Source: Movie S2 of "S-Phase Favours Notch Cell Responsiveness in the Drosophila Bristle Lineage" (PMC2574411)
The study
Each bristle organ on the fly's back comes from one primary precursor cell and its descendants. Notch signalling between sister cells helps set their fates. The authors film living pupae, switch Notch on at chosen moments and follow the cells.

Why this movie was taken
The pupa carries hs-Nintra, an active form of the Notch receptor made after heat shock. It was kept at 25°C except for one 10 min heat shock at 37°C, around 18h18 after pupal formation (APF), marked by a red bar. neuralized-Gal4 drives H2B::YFP (DNA, so nuclei and chromosomes) and PON::GFP (a crescent showing division polarity) in the primary precursors and their progeny. The frames are greyscale with signal dark. Dorsal view, anterior at top; each frame merges 7 optical sections. The clock gives h:min APF, 16:42 to 22:39 over 120 frames, about 3 min apart. No scale given.

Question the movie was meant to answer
How do the cells of each cluster divide, and what nuclei result, when the Notch pulse comes at different times after the primary precursor's division?

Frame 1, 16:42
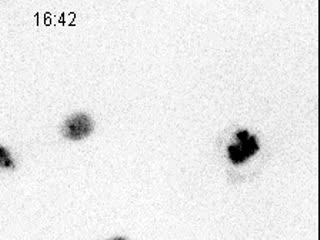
Each bristle organ starts as one primary precursor (pI) in the epithelium of the back. In normal development pI divides along the anterior-posterior axis and Numb, which its partner PON helps localise, passes to the anterior daughter, pIIb. Numb blocks Notch there, while the posterior daughter, pIIa, receives the Notch signal. pIIb divides first, giving a small glial cell and pIIIb, which makes the neuron and sheath; pIIa then makes the socket and shaft. Fate is therefore tied to a particular order and orientation of divisions. The heat shock, about an hour and a half from now, will give every cell active Notch whether or not it inherited Numb, testing whether Notch also controls when a cell divides.

For now Notch has not been experimentally switched on, and the precursors are out of step. The right-hand cell has entered mitosis: its H2B-labelled chromatin is condensed into a dense, lobed mass, probably prometaphase, with faint signal filling the surrounding cell but no clear PON crescent. The left-hand cell is still in interphase, with a round, paler, diffusely labelled nucleus. Both nuclei stand alone, so both cells are probably undivided pI cells. This asynchrony means that one pulse should catch their lineages at different ages after pI division.

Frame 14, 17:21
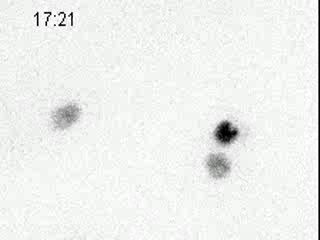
The right-hand pI has divided asymmetrically, giving its two daughters different starting conditions for Notch signalling. PON gathered into an anterior cortical crescent by 16:48 and sharpened by 16:51, while the chromatin was still one compact mass. The chromosomes separated by 16:57, roughly along the anterior-posterior axis, and the crescent stayed with the anterior daughter. Numb itself is unlabelled, but it normally follows this route, so the anterior cell is probably pIIb and the posterior one pIIa.

By 17:09 both nuclei were rounding up and lying closer together as the elongated dividing cell relaxed. PON lingered in the anterior cell along its border with its sister at 17:03-17:06, then faded. The posterior nucleus now looks paler, but the undivided left-hand nucleus has dimmed too, so a focus shift could contribute; this is not evidence of fate.

A precursor at the left edge separated its chromatin slightly earlier, by 16:51. The left-hand pI remains in interphase. At the heat shock, the right-hand daughters will be about 1 h 20 min past pI anaphase.

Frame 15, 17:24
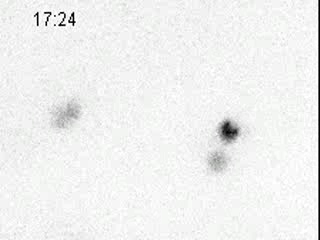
The right-hand sister cells remain two separate interphase nuclei about 27 min after their chromosomes parted, with no PON crescent and no sign of a new mitosis. In this lineage, other work indicates that daughters replicate their DNA soon after pI division and then pause before dividing again, so the cells are probably preparing for their next cycle, which H2B cannot show directly.

All three nuclei have dimmed together, including the undivided left-hand pI, so a focus shift is more likely than chromatin decompacting in every cell at once. The anterior nucleus, probably pIIb, keeps the notch on its side already present at 17:21, perhaps a nucleolus or a fold in the nucleus. The left-hand pI looks patchier, almost two-lobed. This could be early chromatin condensation before mitosis, but a weak signal would look similar, and no crescent has formed, so it cannot yet be called prophase.

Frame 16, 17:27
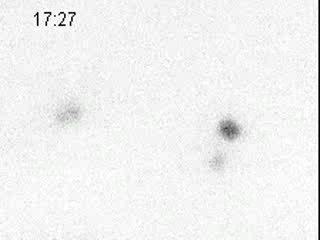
The cells show no new division step: the right-hand sisters are still two interphase nuclei, about 30 min after their chromosomes parted, and the left-hand pI is still undivided. All three nuclei have faded again within 3 min, far too fast and too uniformly for H2B loss, since histones on DNA turn over slowly. The epithelium is more likely still drifting out of the imaged sections, so the posterior sister's near disappearance says nothing about its survival or fate.

The notch in the anterior nucleus, probably pIIb, is no longer visible and its chromatin looks evenly spread. The nucleus may have finished smoothing out after mitosis, but defocus could also hide a notch. The left-hand pI has lost much of its two-lobed look instead of condensing further, which weakens the earlier suggestion of prophase, and no PON crescent has formed. It therefore probably remains in interphase, most likely G2, before its asymmetric division.

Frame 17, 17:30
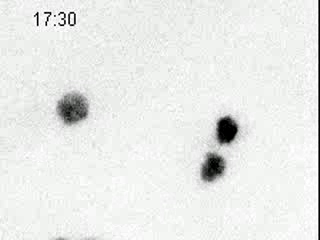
The cells have not moved to a new stage. All three nuclei regain strong H2B signal within 3 min, including the undivided left-hand pI, which confirms that the earlier fading was focus drift. The posterior sister, probably pIIa, is intact 33 min after the chromosomes parted.

In focus, the left-hand pI has a single, round, finely mottled nucleus, larger than either daughter's and with no PON crescent. That fits a cell still in interphase, probably G2, and makes the two-lobed look at 17:24 a weak-signal effect rather than prophase.

The right-hand sisters have smaller, denser nuclei, as expected for cells that each received half of pI's replicated chromatin. The anterior nucleus, probably pIIb, remains darker than its slightly elongated, unevenly labelled sister. Mitosis shares chromatin equally, so the difference probably reflects compaction or depth: the anterior nucleus also stayed most visible during the drift, favouring depth. It does not yet show a difference in fate or cell-cycle phase.

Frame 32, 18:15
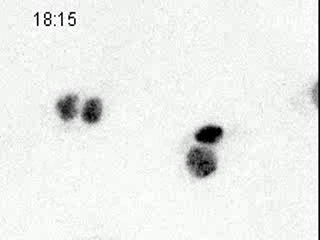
The left-hand pI has now divided asymmetrically. Its chromatin condensed by 17:36, so the mottled nucleus at 17:30 was probably very late G2 or early prophase. By 17:42 PON had formed a crescent facing the right-hand cluster and tilted anteriorly; by 17:48 the chromosomes had parted and PON outlined only the daughter on that side, probably pIIb. This division ran well off the anterior-posterior axis, so PON inheritance identifies the daughters better than position. By 18:15 PON has faded, and the nuclei have drawn together and pivoted.

The older sisters remain undivided, but their nuclei have diverged: the posterior one, probably pIIa, has enlarged into a paler, mottled nucleus, while its sister stays dense and has become elongated. This growing difference weakens the depth explanation and suggests different nuclear growth or compaction, perhaps linked to fate, though unequal reporter expression could contribute.

The imminent pulse should therefore catch one pair about 30 min after anaphase, the other about 80 min.

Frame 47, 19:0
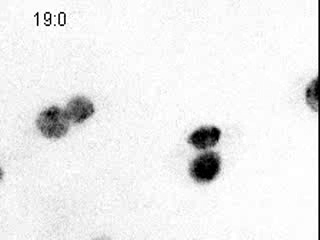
The heat pulse has now been given, marked from 18:18 to 18:24, so every cell has probably begun making active Notch. It caught the left-hand sisters about 30-36 min after anaphase and the right-hand pair about 81-87 min after. Neither pair has divided or formed a PON crescent by 19:00. For the older pair, now 2 h past anaphase, that is not yet clear evidence of delay.

The left-hand sisters are becoming unequal: the one that did not inherit PON, probably pIIa, has the larger nucleus, repeating the size difference in the older pair. It was already enlarging at 18:24, too early for newly made Nintra, so normal Notch asymmetry is the likelier cause. The pair has also pivoted, bringing probable pIIb more anterior.

In the right-hand pair the contrast has narrowed. Posterior H2B signal rose by 18:30, and the compact anterior nucleus broadened by 18:45, now showing coarse clumps and a cleft. Histone accumulation or changing compaction could contribute, as could depth; early prophase is possible but unproven. Nuclear density alone is therefore a poor fate marker.

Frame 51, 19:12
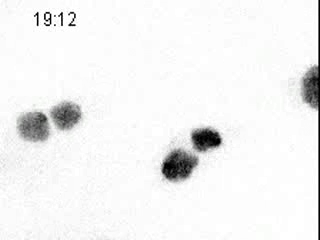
Both sister pairs are still in interphase about 48 min after the pulse, even though the cells have probably had time to make active Notch. No nucleus has condensed into mitotic chromosomes and no PON crescent has formed. The right-hand sisters are now about 2 h 15 min past anaphase, close to when pIIb would normally divide, so a delay cannot yet be claimed.

The cleft in the right-hand anterior nucleus, probably pIIb, was gone by 19:03, and its chromatin has not condensed progressively since, which weakens the prophase suggestion at 19:00. Its sister's nucleus has become paler and mottled again and has changed shape, stretching and indenting briefly around 19:09; such rapid reshaping suggests a soft interphase nucleus being pushed by its surroundings.

The right-hand sisters have pivoted, mainly because the posterior nucleus moved sideways, and nuclei in both pairs have moved apart. The cells may be rearranging their contacts, though tissue movement probably contributes; neither change reveals Notch activity.

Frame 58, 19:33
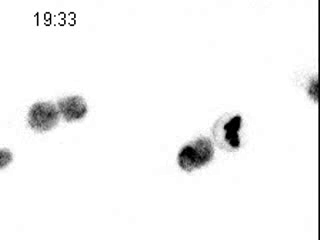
The older pair's pIIb has entered mitosis ahead of its sister, condensing about 2 h 27 min after pI anaphase, so the pulse, given 81-87 min after that anaphase, did not block its entry. Its chromatin coarsened into dense clumps by 19:24, far later than the prophase I raised at 19:00. By 19:27 faint signal filled the rounding cell, so the nuclear envelope had probably broken down, and by 19:33 the chromosomes form a compact bar, probably a metaphase plate near the side away from its sister.

pIIb normally divides roughly perpendicular to the epithelium, which from above should show the plate as a disc. This edge-on bar suggests a more planar spindle, perhaps a Notch effect, but tilt or incomplete alignment could also explain it. A faint rim faces the sister, though not yet a convincing PON crescent.

The elongated, unevenly labelled pIIa nucleus remains in interphase, as does the left-hand pair, only about 105 min past anaphase. Entry order is still normal in the older cluster.

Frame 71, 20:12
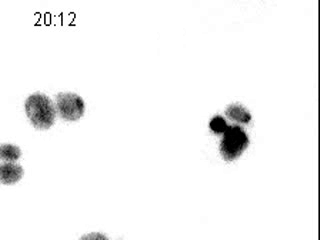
The older cluster's pIIb has divided into two unequal daughters, so this cell behaves much like a normal pIIb despite the pulse. Its chromosomes had parted by 19:39, about 2 h 42 min after pI anaphase. They lay far apart across the anterior-posterior axis, supporting a spindle with a strong planar component, though merged sections cannot exclude tilt.

The daughter facing pIIa, the side of the faint rim at 19:33, kept a weak halo of signal and probably inherited PON. Its nucleus remains small and dense, while its sister's had begun expanding and paling by 19:45. In unshocked bristles the glial cell is the pIIb daughter that inherits PON and has the small, bright nucleus (PMC2715135), so the pair fits a glial-like cell and pIIIb, though no fate marker confirms it. The daughters then drew together as the cluster pivoted.

pIIa remains undivided; its darker nucleus might be condensing, but overlap or focus could contribute. The younger sisters are also still in interphase about 2 h 24 min past anaphase, somewhat before the age at which the older pIIb divided, so no delay is established.

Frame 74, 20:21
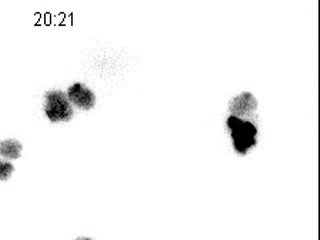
The older cluster's pIIa now appears to be entering mitosis, about 3 h 24 min after pI anaphase and 42 min after pIIb's anaphase. Its nucleus had a dense core and paler margin at 20:15, then became uniformly dense by 20:18 and a smaller, lobed mass by 20:21. This progressive compaction supports the condensation suspected at 20:12, although the small dense pIIb daughter now overlaps one end. Faint signal between the mass and the paler daughter could be the rounding cell's cytoplasm or early cortical PON, but there is no clear crescent. The pulse has not visibly reversed the normal pIIb-then-pIIa order here. The paler daughter stays in interphase.

The younger sisters are now about 2 h 33 min past anaphase, just beyond the age at which the older pIIb's chromatin had condensed. Their chromatin looks denser and coarser in both nuclei, possibly early prophase, but neither is clearly mitotic. Their pair continues to pivot, and a dense chromatin spot, perhaps heterochromatin, has swung round probable pIIb's nucleus, suggesting that the nucleus or cell also rotates.

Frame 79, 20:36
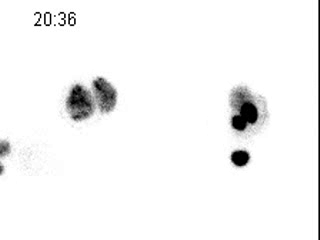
The older cluster's pIIa has divided asymmetrically along the anterior-posterior axis, completing the pIIb-then-pIIa order despite the pulse. Its clumped prometaphase chromatin at 20:24 compacted into a bar lying across that axis by 20:30, with the small dense pIIb daughter overlapping one end. The chromosomes had parted by 20:33, about 3 h 36 min after pI anaphase and 54 min after pIIb's anaphase. A PON rim surrounds only the anterior daughter, normally the Numb-inheriting future shaft cell, so polarity is intact; active Notch could still override the resulting fates. The organ now has four nuclei: pIIa's two daughters, the small dense pIIb daughter and the paler one, probably pIIIb.

The younger sisters are now 2 h 48 min past anaphase, just beyond the older pIIb's age at chromosome separation, yet both nuclei remain mottled and have enlarged rather than condensed. That weakens the early-prophase reading at 20:21 and gives a first hint that the earlier-timed pulse delayed probable pIIb, though natural variation could explain so small a lag.

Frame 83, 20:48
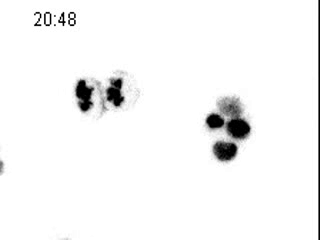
The younger sisters have entered mitosis almost together, about 2 h 54 min after their anaphase, whereas the older pIIb led pIIa by nearly an hour. The sister farther from the older cluster, probably pIIa, formed dense clumps by 20:42; the other followed about 3 min later, and both now have lobed, condensed chromosomes. This near-synchrony fits the earlier-timed Notch pulse giving pIIb a pIIa-like cycle. However, both cells condense between the older pIIb's and pIIa's ages, so pIIa may also be early, or clusters may vary. Their mottling at 20:36 was therefore probably late G2 or early prophase. Faint rims, on the side facing the older cluster in both cells, could be early PON crescents, but also rounding-cell cytoplasm.

In the older cluster, PON has faded and pIIa's daughters have drawn together while their nuclei re-expand. The posterior one, normally the socket precursor, is becoming mottled first. pIIIb remains in interphase.

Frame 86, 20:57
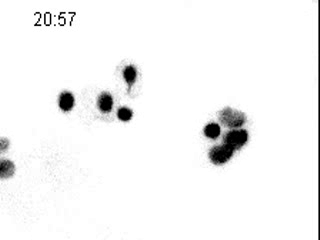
Both younger sisters have divided within the same 3 min interval, about 3 h 6 min after their own anaphase, so they complete mitosis together instead of in the pIIb-then-pIIa order. The rims seen at 20:48 were real PON crescents: they strengthened by 20:51, and by 20:54 the chromosomes had parted. PON stayed with the daughter nearer the older cluster in probable pIIa's division and with the anterior daughter in probable pIIb's, so each division still gave PON to one daughter. The polarity machinery therefore still works despite the pulse.

Probable pIIb's chromosomes separated within the epithelial plane, as widely as pIIa's, and its daughters' nuclei are so far similar in size. Together with the synchrony, this supports a pIIa-like division driven by early active Notch. However, the older pIIb also had a planar component, and nuclei this soon after mitosis cannot show fate.

A chromatin strand trailed between probable pIIb's daughters and remains as a tail on the PON-inheriting nucleus; one pIIa daughter also showed a short tail at 20:54, already gone. Late-separating chromosome arms could do this in both cells, so faulty segregation is not established.

In the older cluster, pIIIb remains in interphase.

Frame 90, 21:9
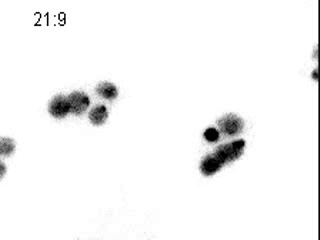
All four daughters in the younger cluster are leaving mitosis and rebuilding interphase nuclei. Their dense H2B masses became mottled by 21:00 and kept enlarging and paling through 21:09, about 15 min after anaphase, while the PON rims faded. The sisters also drew together, until probable pIIa's daughters overlapped.

The key point is that both daughters of probable pIIb are expanding, and to a similar size. In the older cluster one pIIb daughter stayed small and dense while its sister was already paling within 6 min of anaphase, and a compact, glial-like nucleus remains there now. The younger cluster has no such nucleus, which strengthens the case that early active Notch made pIIb divide like pIIa. Its daughters' nuclei nevertheless cover only about 70-75% of the area of pIIa's. Larger nuclei in pIIa's daughters are normal in this lineage (PMC2715135), so the conversion may be incomplete, or the daughters may simply inherit pIIb's smaller size; fate is not marked.

The trailing chromatin tail shortened from 21:00 and was no longer distinct by 21:09, with no separate fragment visible, so it was probably a late-segregating strand drawn back into the nucleus.

pIIIb in the older cluster has still not divided.

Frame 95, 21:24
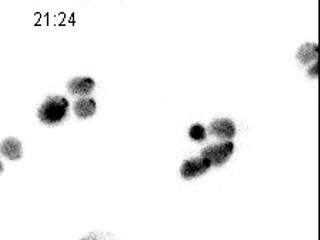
The younger cluster's four cells have settled into interphase 30 min after anaphase, and both probable pIIb daughters still look alike. Their nuclei have become paler, mottled and similar in size, each with a dense spot that is probably clustered heterochromatin. At the same age the older pIIb had already left one compact daughter beside a pale one, so the case for a pIIa-like division here is stronger, though fate remains unmarked.

Probable pIIa's daughters now lie partly on top of each other. The overlap grew steadily from 21:09 to 21:15 and has persisted, with a paler margin of single nucleus still visible around the dark core, so the dark mass is two overlapping nuclei adding signal in the merged sections, not a condensing or lost cell. One daughter may be slipping beneath its sister, as shaft and socket cells normally stack.

In the older cluster, the glial-like nucleus stays compact 1 h 45 min after pIIb's anaphase, and pIIIb remains in interphase. pIIa's elongated daughter nuclei have become more distinct, with the anterior one now paling too.

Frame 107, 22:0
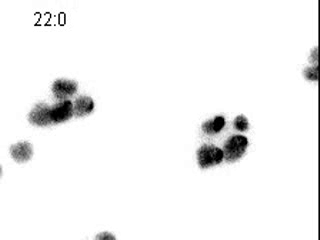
The older cluster's pIIIb has divided, so this organ now has five nuclei, the number expected for glial cell, neuron, sheath, shaft and socket. Its chromatin broke into clumps by 21:42 and aligned into a bar by 21:48. By 21:54 the chromosomes had parted, about 2 h 15 min after pIIb's anaphase and 1 h 20 min after pIIa's. The daughters separated across the plate, partly within the epithelial plane. One now lies alone as a small mottled nucleus; the other is probably the paler nucleus beside the dense glial-like one, although their overlap makes tracing uncertain. The later-timed pulse therefore left the full pIIb, pIIa, pIIIb sequence intact, though fates are unmarked.

The younger cluster still has four interphase nuclei 1 h 6 min after anaphase. Probable pIIa's stacked daughters have partly slid apart, confirming two nuclei and weakening the idea of one sinking for good. No compact glial-like nucleus has appeared, but at the older pIIIb's pace another division would fall after the movie ends, so its absence here cannot settle pIIb's identity.

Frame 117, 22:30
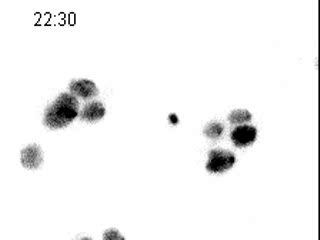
The older cluster's compact pIIb daughter has become mobile and left the organ, as expected of a glial-type cell and hard to explain for a neuron, sheath, shaft or socket cell. Its dense nucleus shifted across the two pIIIb daughters by 22:06, swung back by 22:15, then broke clear between 22:21 and 22:24, ending toward the younger cluster. In other work on these small bristles, this glial cell migrates and then dies by apoptosis. The nucleus is now smaller and very dense, so it may be dying and perhaps carried by a phagocyte, but no fragmentation is visible.

Its departure exposes two similar, paling pIIIb daughters, supporting the earlier five-nucleus count. One pIIa daughter nucleus has become rounder and denser; without a crescent or aligned chromosomes, tilting is likelier than mitosis.

The younger cluster keeps four interphase nuclei 1 h 36 min after anaphase, with no compact or departing cell. That strengthens the case that the early pulse cost pIIb its glial daughter.

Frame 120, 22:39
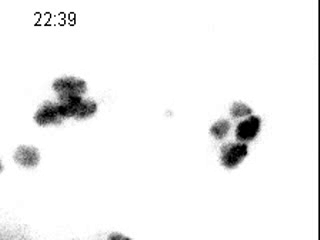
The glial-type cell from the older cluster is being lost from view: its small, dense nucleus is strong until 22:33, fades by 22:36 and is barely detectable by 22:39, about 3 h after pIIb's anaphase. Neighbouring nuclei keep their signal, so general focus drift is not the cause. The cell could be dying, its reporter quenched or degraded inside a phagocyte, but without visible fragments, it may simply have moved below the imaged sections.

The older organ is left with four nuclei. The pIIa daughter nucleus that looked round and dense at 22:30 has elongated again, which supports tilting rather than mitosis.

The younger cluster's four nuclei slide into a new arrangement but remain in interphase 1 h 45 min after anaphase, with no glial-type cell. Early pulse timing thus goes with synchronous, pIIa-like divisions, and later timing with the normal sequence. Both now have four nuclei, reached by different routes; one cluster each and no fate markers limit the conclusion.

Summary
Each bristle precursor (pI) divides asymmetrically. PON marks the side that normally inherits Numb, so one daughter (pIIb) blocks Notch and the other (pIIa) receives it. The right-hand pI reached anaphase by 16:57, the left-hand pI by 17:48. The pulse, marked from 18:18 to 18:24, therefore met sister pairs about 81-87 and 30-36 min old and probably drove active Notch in all four cells.

The older cluster kept the normal sequence: pIIb divided by 19:39 into a compact and a paler daughter, pIIa by 20:33, and the paler cell, probably pIIIb, by 21:54. That made five nuclei. The compact, glial-like cell then left (22:21-22:24) and was almost undetectable by 22:39, leaving four.

The younger sisters instead condensed almost together (20:42-20:45) and both divided by 20:54. Their four daughters rebuilt interphase nuclei, with no compact cell and no further division by 22:39. Early Notch probably made pIIb behave like pIIa, while the older pIIb was already past that sensitivity. The sensitive period may be tied to cell-cycle phase, such as DNA replication, but that is a guess: nothing here reports phase.

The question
The movie answers the question partly. Division pattern and nuclear outcome clearly differ between clusters: the later-timed pulse leaves successive pIIb, pIIa and pIIIb divisions (19:39, 20:33, 21:54), while the earlier-timed pulse goes with synchronous divisions (20:54) and four nuclei without a compact one (21:09-22:39). In unshocked abdominal bristles pIIb also leads, at about 1 h 50 min after pI division against 3 h 20 min for pIIa (PMC2409322), so the synchrony is the unusual pattern. Both clusters are in the same pupa and received the same pulse, which favours cell age as the cause. However, there is one fully followed cluster per timing, no unshocked control and no fate marker; clusters at the edges are only partly in view. Probable pIIb's daughters also began with smaller nuclei than pIIa's, so conversion may be incomplete. The younger cluster was followed for only 1 h 45 min after dividing, too short to exclude a later pIIIb-like division. The final four-nucleus counts match but arise differently.

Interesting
1. The younger sisters met in the middle: they divided 3 h 6 min after pI anaphase, against 2 h 42 min for the older pIIb and 3 h 36 min for pIIa. Notch may delay pIIb while something, perhaps the pulse or sister-cell contact, advances pIIa. The timing is clear, the cause uncertain. Time many clusters with and without the pulse, adding a cell-cycle phase reporter.

2. PON crescents still formed in both younger sisters (20:48-20:54), on the side facing the older cluster, and each division left PON with one daughter, in pIIb's case the anterior one. Polarity machinery probably tolerates active Notch, so Numb may be inherited normally yet overridden. I am fairly sure of PON, not of Numb. Image tagged Numb with socket and shaft markers.

3. The glial-like cell stayed compact from birth, left the organ with a nucleus about half its earlier area, and lost its signal within about 6 min (22:33-22:39). In unshocked bristles this cell dies by apoptosis at 21-24 h APF (PMC2715135), which fits. It may be dying or engulfed, or may have moved below the sections; I am unsure. Use deeper stacks, a caspase reporter, Repo staining and labelled phagocytes.

